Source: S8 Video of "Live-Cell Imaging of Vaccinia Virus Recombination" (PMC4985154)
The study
The authors use fluorescent reporters and live spinning-disc confocal microscopy to time genetic recombination in cells infected with vaccinia virus, which replicates its DNA in cytoplasmic sites called factories.

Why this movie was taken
It tests recombination between a plasmid and a virus. BSC-40 cells (African green monkey kidney) constitutively express EGFP-cro, a DNA-binding fusion protein that can label nuclear, viral and transfected DNA. They were transfected with linearized plasmid carrying a promoterless mCherry-cro gene, then 4 h later infected (MOI 5) with a virus carrying an early-late promoter driving a truncated, non-fluorescent mCherry. Neither piece alone should give red fluorescence; a recombined gene could. Panels: left, GFPcro (inverted grey, dark = signal); middle, mCherry (inverted grey); right, merge (EGFP green, mCherry red). One image every 5 min, starting immediately after infection, up to 10 h; printed clock is h:min. Arrows were added by the authors to mark features of interest. No scale bar is visible in the supplied frames.

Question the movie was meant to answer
How is EGFP-cro-labelled DNA distributed over the infection, and does mCherry signal from recombination appear, and if so when and where?

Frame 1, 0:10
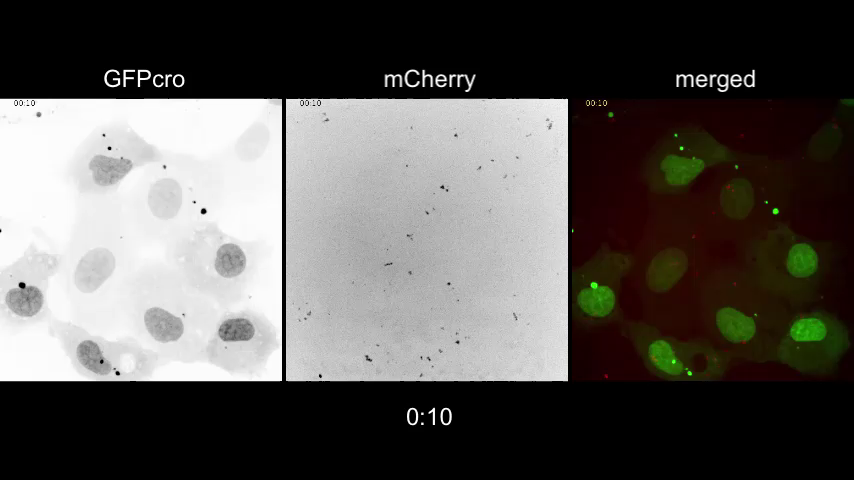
These BSC-40 cells carry the parts of a split gene. Each makes EGFP-cro, which binds DNA without strong sequence preference here and so marks DNA wherever it is accessible. Vaccinia normally enters, transcribes early genes from its core, uncoats, and copies its genome in cytoplasmic factories using its own polymerase. In other work, that replication machinery also joins DNAs sharing homologous sequence, probably by exposing and annealing single strands. Here the virus supplies a promoter and truncated mCherry, while the plasmid supplies promoterless mCherry-cro. Only a joined gene should make red protein, and its cro domain should hold that protein on DNA, so the movie asks whether and when the two DNAs meet and recombine.

At ten minutes the cells still look uninfected: EGFP-cro is concentrated in smooth, intact nuclei, with fainter cytoplasm, and its level differs from cell to cell, probably reflecting uneven expression. No factories are visible. Compact, intense EGFP-cro spots lie outside or against several nuclei; these are probably clumps of transfected plasmid, too bright and early to be replicated viral DNA. No cell shows mCherry in its nucleus or cytoplasm; the scattered specks ignore cell outlines and are probably debris or autofluorescence, not recombinant protein.

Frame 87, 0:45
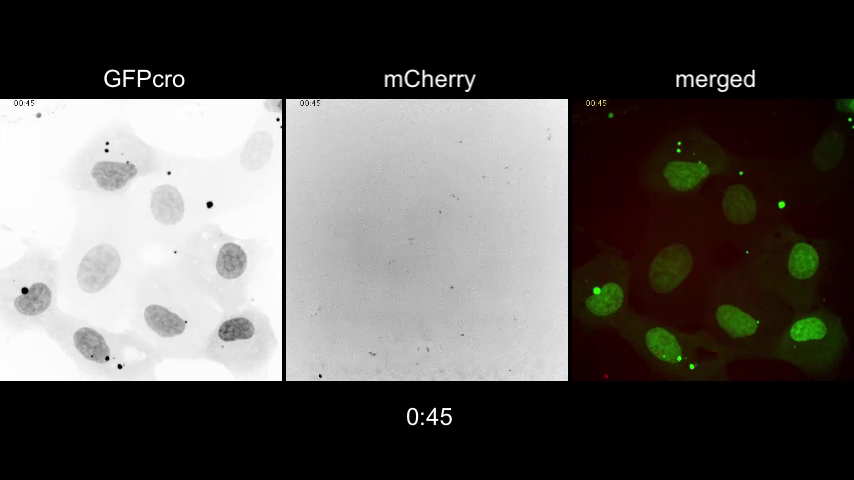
The infection is still in its silent opening phase, while the transfected DNA is already moving about the cytoplasm. The compact EGFP-cro bodies, three of them marked by the authors, shift against the nuclei. Two above the uppermost nucleus draw closer together. The small marked body leaves its large neighbour rather than joining it: it slips past the large body by 0:30, swings back beneath the nucleus at 0:40, and by 0:45 lies about a nuclear length away. The large body looks lobed at 0:25, while the small one is still separate, and is rounded again by 0:45, so that lobing is probably its own change of shape. A jump of about one nuclear length in five minutes suggests cytoskeletal transport of plasmid aggregates. Because EGFP-cro reaches them, at least part of that DNA is probably exposed to cytosol rather than sealed in endosomes.

Nuclei remain intact, and no factories have formed. In other work, vaccinia at this stage is entering, uncoating and making early proteins, before its DNA replication. No cellular mCherry appears, as expected without a joined gene; the scattered specks fade, probably by bleaching, which supports calling them background.

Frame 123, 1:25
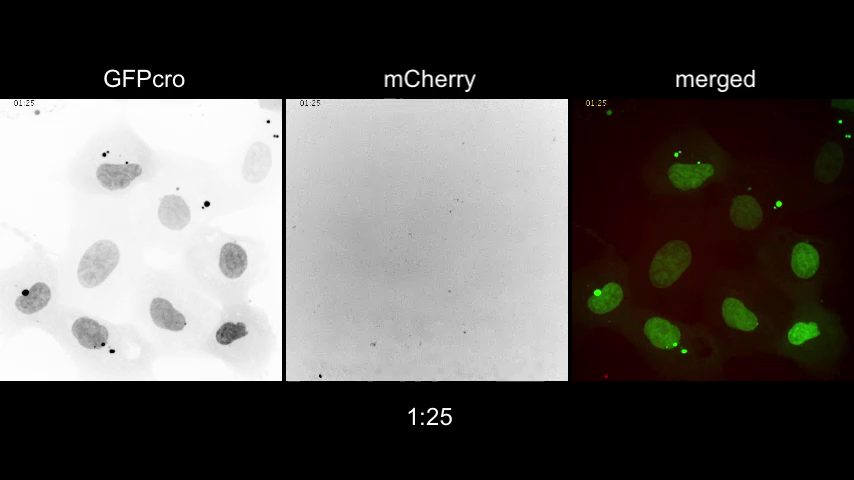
The transfected DNA is still being carried around the cytoplasm, and it can reverse direction. The small EGFP-cro body that had left the large one lingers below the nucleus until 0:55, then turns back, passes the nuclear edge at 1:00, and by 1:20 lies against the large body again. A return of more than a nuclear length in about 15 minutes, along much the same route, probably reflects motor-driven transport along the cytoskeleton rather than diffusion. The two remain distinct at 1:25, so this is contact, not proven fusion. Likewise, the pair above the uppermost nucleus comes nearly together around 0:55 and separates again, so closeness alone does not mean aggregates merge.

The most strongly labelled nucleus becomes indented and lobed from about 1:05, probably deformed by the cytoskeleton as its cell changes shape; its envelope looks intact. No new cytoplasmic EGFP-cro sites resemble factories, and no cell makes mCherry. Nothing yet shows viral DNA replicating or joining the plasmid.

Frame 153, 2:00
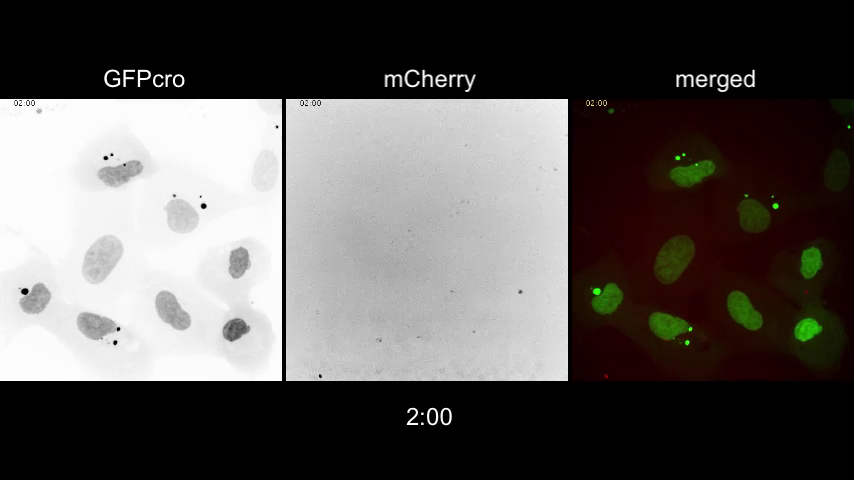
The transfected DNA keeps moving as separate aggregates, while some infected cells begin to change shape. The small EGFP-cro body that had reached the large one does not fuse with it: it lies beneath it at 1:30–1:35, a similar spot sits well to the far side at 1:40, and from 1:45 one lies above. If this is one particle, its earlier contact was transient, perhaps because it switches between transport and loose tethering. The pair above the uppermost nucleus also nearly touches at 1:35 and parts again.

The nucleus at the right edge of the group narrows and becomes irregular from about 1:40, as its cell's cytoplasmic margin grows more distinct. The brightest nucleus, lobed earlier, becomes more compact. This probably reflects contraction of these cells; in other work, the vaccinia protein F11 drives ROCK-mediated contraction from 2 h after infection (PMC5425256), though ordinary motility could also do this.

No factory is visible. One mCherry speck appears only at 2:00, away from any EGFP-cro-labelled DNA, so it is probably debris rather than recombinant protein.

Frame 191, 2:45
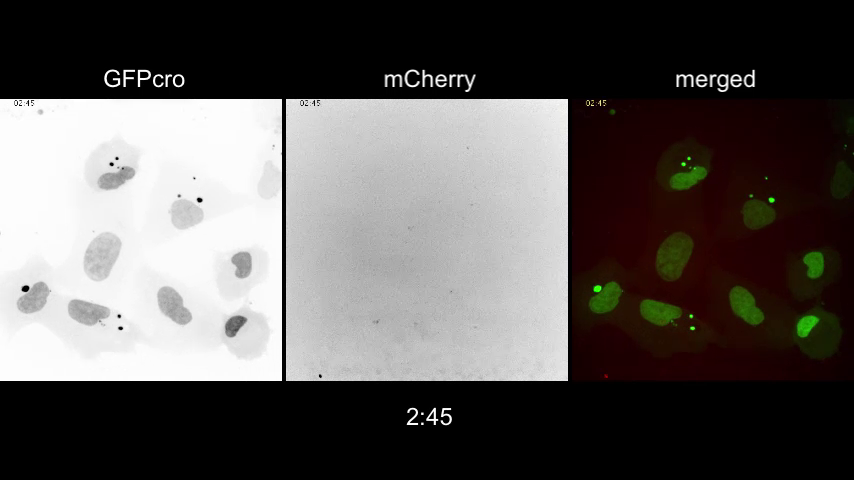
Several infected cells are now contracting and reorganising around their nuclei, still without visible viral DNA replication. The uppermost cell and the two at the right side of the group draw into rounder, sharper-edged bodies, and EGFP-cro shows their cytoplasm more distinctly, probably because the cells thicken. Their nuclei change too: the wrinkled outlines seen until about 2:15 smooth out, and by 2:45 the two right-hand nuclei are kidney-shaped, each concave toward the bulk of its cytoplasm. Contractile or centrosomal cytoskeleton probably presses there. Rounding fits the early vaccinia cytopathic effect, but no uninfected control is shown.

The plasmid aggregates still do not merge. The small one beside the large body nearly touches it again at 2:20, then leaves between 2:20 and 2:25 and keeps its distance through 2:45, so contacts are brief and departures abrupt. The lower-left nucleus withdraws from the aggregate beside its tip.

No factory has appeared. The 2:00 mCherry speck is gone by 2:05, supporting debris, and no cell makes recombinant protein.

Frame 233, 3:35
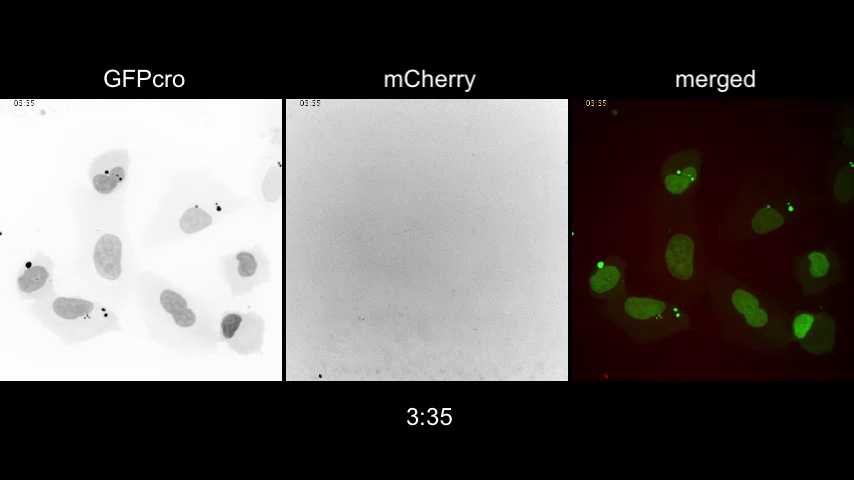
Cell contraction now spreads to the left of the group. The leftmost cell keeps a broad margin against its neighbour until about 3:25, then by 3:35 draws into a compact body, its elongated nucleus rounding with it. That abrupt change suggests adhesions letting go under actomyosin tension, as expected of the early vaccinia cytopathic effect. The uppermost cell narrows too, and its nucleus becomes more deeply two-lobed.

The transfected DNA stays mobile. In the upper-right cell, the small aggregate that had moved away comes back, still clear of the large one at 3:30 and close against it by 3:35, so that dispersal was reversible. The uppermost cell's pair splits as one member crosses over the nuclear cleft. The lower cell's pair turns about itself without merging.

No clear factory has formed. The tiny EGFP-cro specks beside the lower nucleus have been there since about 2:00 without clear growth, which makes small plasmid fragments more likely than replicating viral DNA; a speck over the leftmost nucleus is too small to assign. No cell makes mCherry.

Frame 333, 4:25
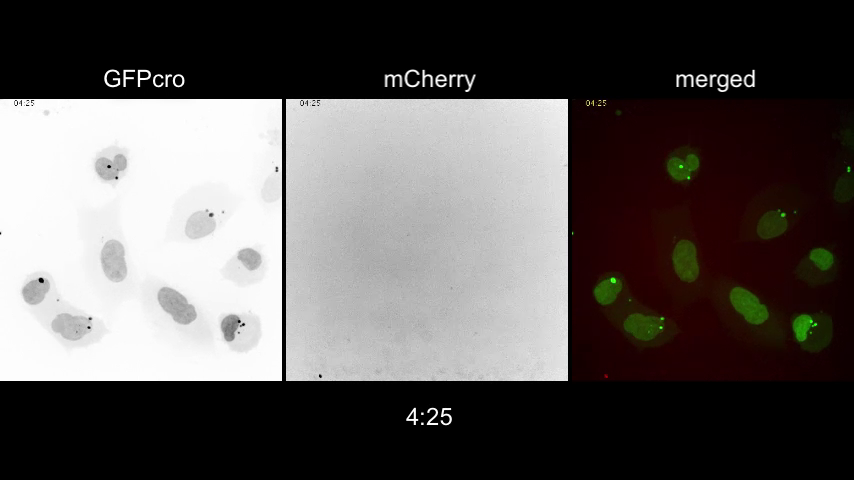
The most strongly labelled cell, at the lower right, may now be starting viral DNA replication. It had no obvious cytoplasmic EGFP-cro bodies at 3:35 and at most a faint speck at 4:05, but by 4:25 several compact ones sit in the hollow of its nucleus. The timing and juxtanuclear position fit nascent factories; plasmid aggregates rising into focus as the cell rounds could look the same, and only growth would distinguish them.

Elsewhere the transfected DNA gathers at nuclei. The upper-right cell's main aggregate reaches the nuclear edge by 4:25, and the leftmost and uppermost cells' largest aggregates come to overlie their nuclei, probably above or below them rather than inside. The authors' 4:05 arrow points to the upper-right nucleus, where I see no clear factory.

Contraction continues: the uppermost cell rounds and separates from its neighbour below, leaving a gap by 4:25. No cell makes mCherry, so no productive recombination is yet detectable.

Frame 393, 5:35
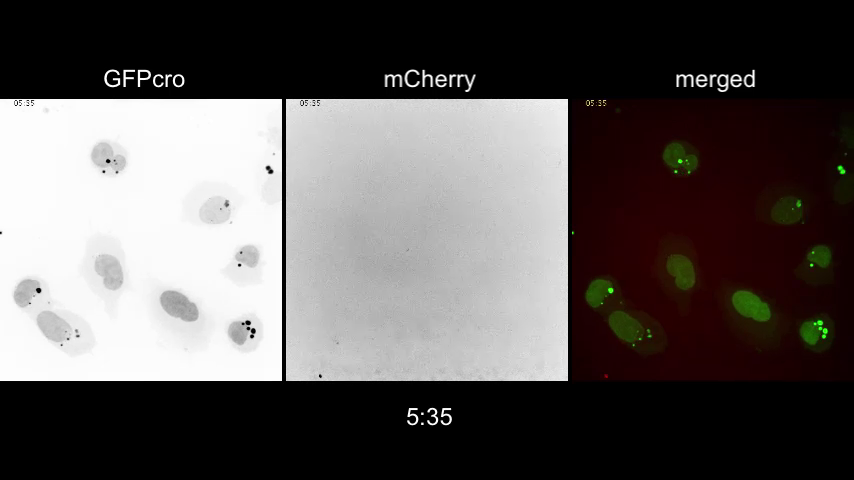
DNA replication in factories is now probably under way in several cells. In the lower-right cell, the compact bodies in the nuclear hollow enlarge steadily from 4:25 to 5:35, which strengthens the case for factories: plasmid rising into focus should not keep growing for an hour. At the right edge of the field, beyond the upper-right cell, a juxtanuclear pair of bodies more than triples its labelled area. In other work, transfected plasmid is itself copied in vaccinia factories (PMC1079961), so growth marks replication but not which DNA is copied. The cell above the lower-right one has only a faint speck at 4:25, which strengthens by 5:00, and two bodies by 5:35. New bodies also intensify below the uppermost nucleus, and small ones appear beside both left-hand nuclei. These staggered starts probably reflect different times of entry and uncoating. Nuclei of cells with growing bodies pale meanwhile, perhaps because accumulating DNA draws EGFP-cro away.

The upper-right cell's plasmid aggregate instead turns paler and granular from 4:50, so it may be loosening, or leaving focus, while a tiny new speck persists below its nucleus from about 5:00. The central cell retracts its long upper process as its nucleus becomes cleft.

No cell makes mCherry: either no functional gene has been joined yet, or its product is still too scarce or immature to fluoresce.

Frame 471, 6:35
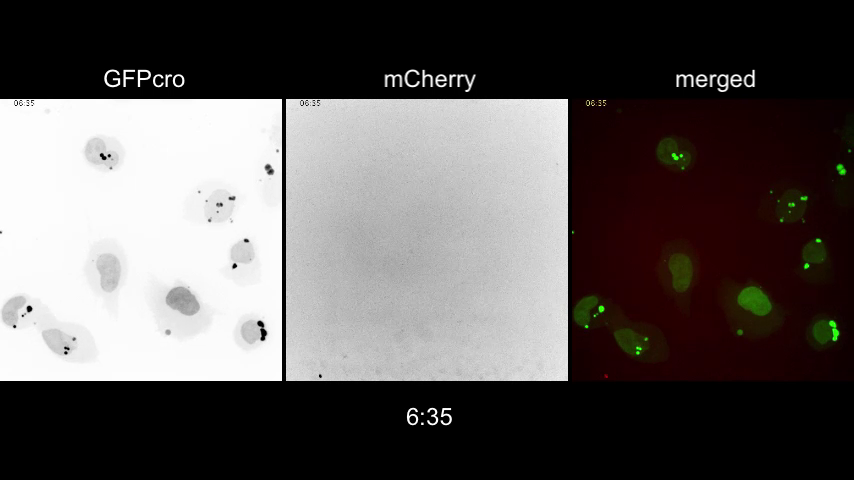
DNA replication is probably spreading to the upper-right cell, where tiny EGFP-cro specks gather around the nucleus from about 5:40, increase by 6:05, when the authors' arrow points to them, and are larger by 6:35. Growth at several separate sites suggests factories founded by different genomes. Its old plasmid aggregate also thickens and by 6:05 has divided into separate groups, so its fragments could contribute; EGFP-cro cannot tell the two DNAs apart, and plasmid can replicate in factories too.

In the lower-right cell, the bodies pack into a nearly continuous chain along the nuclear edge, although touching need not mean their DNA mixes. The cell above it enlarges its two bodies at opposite ends of a paling nucleus, and the right-edge pair keeps enlarging. The uppermost cell's bodies cluster over its nuclear cleft. The leftmost nucleus becomes crescent-shaped around its persistent large body, probably plasmid, while smaller bodies in the same hollow grow, probably as factories.

The central cell and its strongly labelled neighbour draw apart and contract too, though less than the others, so both may be infected; neither has a clear factory, which suggests a delay. No cell makes mCherry; replication alone has not yet yielded detectable recombinant protein.

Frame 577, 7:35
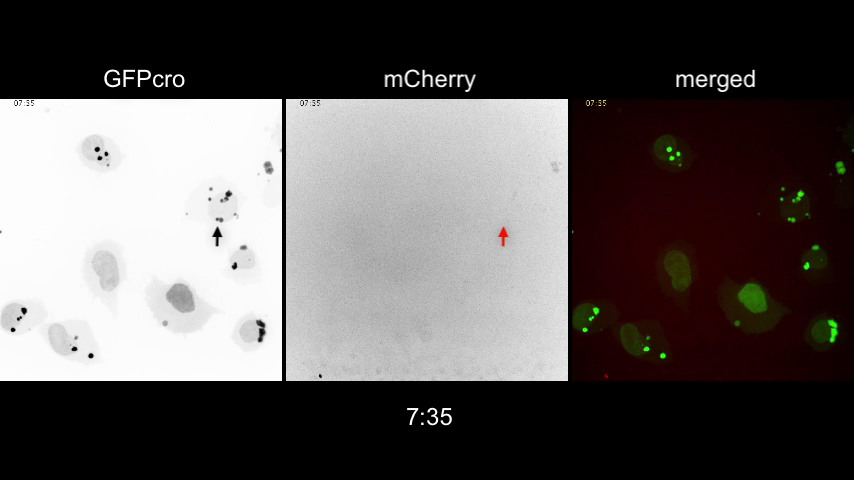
Recombinant protein has probably appeared for the first time, in the right-edge cell beyond the upper-right cell. Faint mCherry emerges there by 7:05–7:10, strengthens steadily through 7:35, and matches its paired EGFP-cro bodies, as expected if a joined gene makes mCherry-cro that binds DNA in factories. Bleed-through is unlikely because denser EGFP-cro bodies elsewhere give no mCherry. Transcription, translation and fluorophore maturation take time, so joining must have come earlier. The bodies' EGFP-cro was already paling at 6:55, before clear mCherry, and continues to pale as they spread; competition from mCherry-cro therefore cannot be the whole cause, and loosening or less available EGFP-cro probably contributes.

In the upper-right cell, putative factories enlarge and cluster along the nucleus. The authors' 7:30 arrows mark a pair at its lower edge, but I cannot resolve clear mCherry there.

In the lower-left cell, two touching bodies become one, suggesting coalescence, while another moves outward. The leftmost cell's smaller bodies keep growing. The central cell and its strongly labelled neighbour still lack clear factories.

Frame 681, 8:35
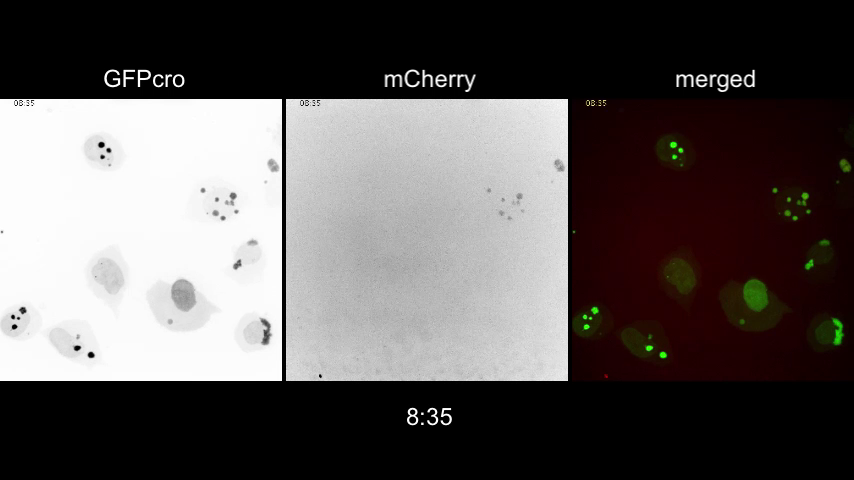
Recombination has now produced detectable protein in the upper-right cell, which contains many factories. Faint mCherry appears at its largest EGFP-cro body by 7:45, at the authors' arrowed pair by 7:55, and at most of its bodies by 8:15, strengthening to 8:35. This spread does not require joining in every factory: mCherry-cro made from one or a few recombinant genes could diffuse through the cytoplasm and bind DNA elsewhere. The first sites may simply hold more DNA or lie nearer the source. The arrowed pair overlaps at 7:55–8:05 but is separate again by 8:35, so no lasting fusion is shown.

The leftmost cell may be joining them: from about 8:25 a trace of mCherry rises above background over its EGFP-cro bodies, roughly a tenth as strong as in the upper-right cell.

EGFP-cro pales in the upper-right bodies as mCherry rises, consistent with competition for DNA. But the lower-right cell's chain also pales and loosens without visible mCherry, so factory maturation probably contributes.

The central cell shows tiny EGFP-cro specks at its nucleus from about 8:15, possibly late-starting factories. The uppermost and lower-left cells have dense bodies but no mCherry, so abundant DNA alone does not ensure detectable recombination.

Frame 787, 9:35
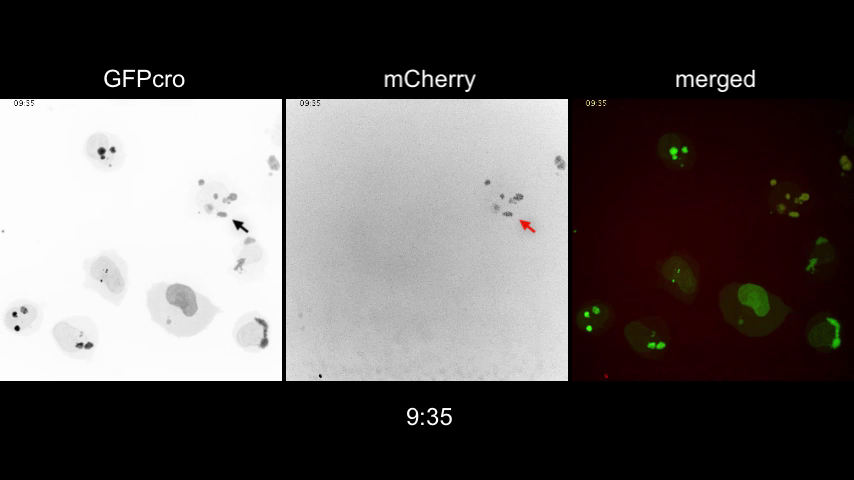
Recombinant mCherry-cro keeps accumulating in the upper-right cell, where two factories now join. The authors' arrowed bodies are separate at 9:05, close at 9:15, touching by 9:25 and one elongated body by 9:35, in both EGFP-cro and mCherry. Both already carried mCherry, so this contact cannot have started the cell's red signal. It could let their genomes mix, but a shared outline does not prove that.

A third cell now makes recombinant protein: mCherry over the leftmost cell's bodies about doubles and matches their pattern, though it stays roughly ten times weaker than in the upper-right cell. A late or rare joining, or fewer copies of the joined gene, could explain that. Two of its bodies also merge by 9:30.

Other factories loosen. One beside the upper-right nucleus turns pale and granular while keeping mCherry, and the cell below spreads its compact lower body into a branched cluster from 9:15. This fits late factory maturation, perhaps as genomes are packaged into virions, which these labels cannot show.

The central cell's nuclear specks darken into distinct dots by 9:35, supporting late-starting factories. In the lower-left cell, two large bodies meet without detectable mCherry. Recombinant protein is thus confined to three cells, so neither factory growth nor contact suffices for a visible product.

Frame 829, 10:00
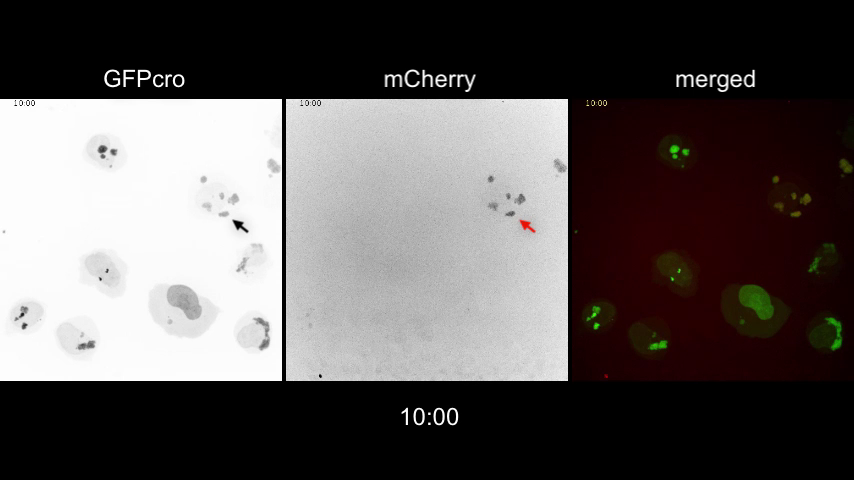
Late factory remodelling now reaches the leftmost cell, while recombinant protein stays in the same three cells. That cell's compact EGFP-cro bodies lose their round outlines: one stretches from about 9:40 into an irregular strand that meets the lobed body beside it, and looks beaded by 10:00. This resembles the earlier loosening in the cells at the right, so these bodies are probably maturing factories, perhaps with some plasmid. Loss of the surrounding ER membrane and the start of virion assembly, known from other work (PMC6964908), could underlie it, but neither is labelled here. Its faint mCherry follows the bodies as they change shape, as expected of DNA-bound mCherry-cro.

In the upper-right cell, the factories that joined remain one mCherry-cro-labelled body through 10:00, so their union lasts at least 25 minutes. Its mCherry is still high, while that of the right-edge cell has levelled off. The central cell's dots darken, consistent with slow, late replication.

By ten hours, mCherry-cro is strong in two cells, first seen near 7:05–7:10, well after factories appeared, and faint in a third. Plasmid–virus recombination yielding visible product was therefore limited to a minority of these cells, although joining itself must precede the signal and some events may go undetected.

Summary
EGFP-cro follows accessible DNA, while mCherry-cro should be made only after plasmid and virus sequences join. At 0:10 EGFP-cro marked intact nuclei and compact cytoplasmic bodies, probably transfected plasmid, which moved about for hours, touching and parting again; one small body left a large one, travelled about a nuclear length away, and returned by 1:20. From about 1:40 cells contracted and rounded, as expected of the early vaccinia cytopathic effect. New EGFP-cro bodies appeared beside the lower-right nucleus by 4:25 and grew through 5:35, so they are probably viral factories; a pair in a right-edge cell more than tripled in area over the same time. Other cells followed at staggered times, the upper-right cell mainly from about 5:40 and the central cell after about 8:15, while nuclei paled. mCherry became visible at the bodies of the right-edge cell by 7:05–7:10, in the upper-right cell from 7:45, and, much more faintly, in the leftmost cell from about 8:25. Two upper-right bodies, both already mCherry-positive, joined between 9:15 and 9:35. Late on, bodies loosened into irregular or branched shapes, probably as factories matured. The central cell's strongly labelled neighbour contracted least and formed no clear factory; the one pale body over it drifted in from outside.

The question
The movie answers this partly. EGFP-cro begins in nuclei and plasmid-like bodies (0:10, 2:00), then concentrates in growing, mostly juxtanuclear factories (4:25, 7:35) that later loosen (10:00). It cannot separate plasmid from viral DNA, and in other work transfected plasmid is itself copied in factories (PMC1079961). mCherry does appear, late and at EGFP-cro-labelled bodies: at the right edge by 7:05–7:10, in the upper-right cell from 7:45, and faintly but reproducibly over the leftmost cell's bodies from 8:25 to 10:00. Dense bodies in the uppermost, lower-left and lower-right cells stay negative, which argues against bleed-through. The study's companion movie of the truncated-mCherry virus without plasmid shows contraction and factories but no visible mCherry. Given the design, this indicates recombination, but the signal dates detectable protein, not joining. Because mCherry-cro can diffuse, it does not show which factory hosted the event.

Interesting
1. Plasmid-like bodies were visible near all three mCherry-positive nuclei before factories formed, yet the uppermost and lower-left cells also had them without clear mCherry. Plasmid may be necessary but limited by access to factories. I am moderately sure of the pattern, but it rests on few cells. Labelling plasmid and viral DNA with distinct operator arrays would test it.

2. Nuclei roughly halve in EGFP-cro label as factories grow (in the uppermost cell and the cell above the lower-right one, 4:25 to 7:35), while the factory-free neighbour's nucleus barely changes, so bleaching is not enough. Factories may draw EGFP-cro away, or host shutoff may reduce its synthesis. The right-edge bodies pale before clear mCherry appears, so displacement by mCherry-cro is not the only cause there. Measuring total EGFP with and without cytosine arabinoside, which blocks viral DNA replication, would help.

3. Most bodies in the upper-right cell gain mCherry within about 30 minutes, before the later-arrowed pair joins. A few recombinant genes could supply a shared protein pool. This is plausible but unproven; single-molecule RNA FISH for transcripts spanning the joined gene, combined with FRAP of mCherry-cro, could test it.

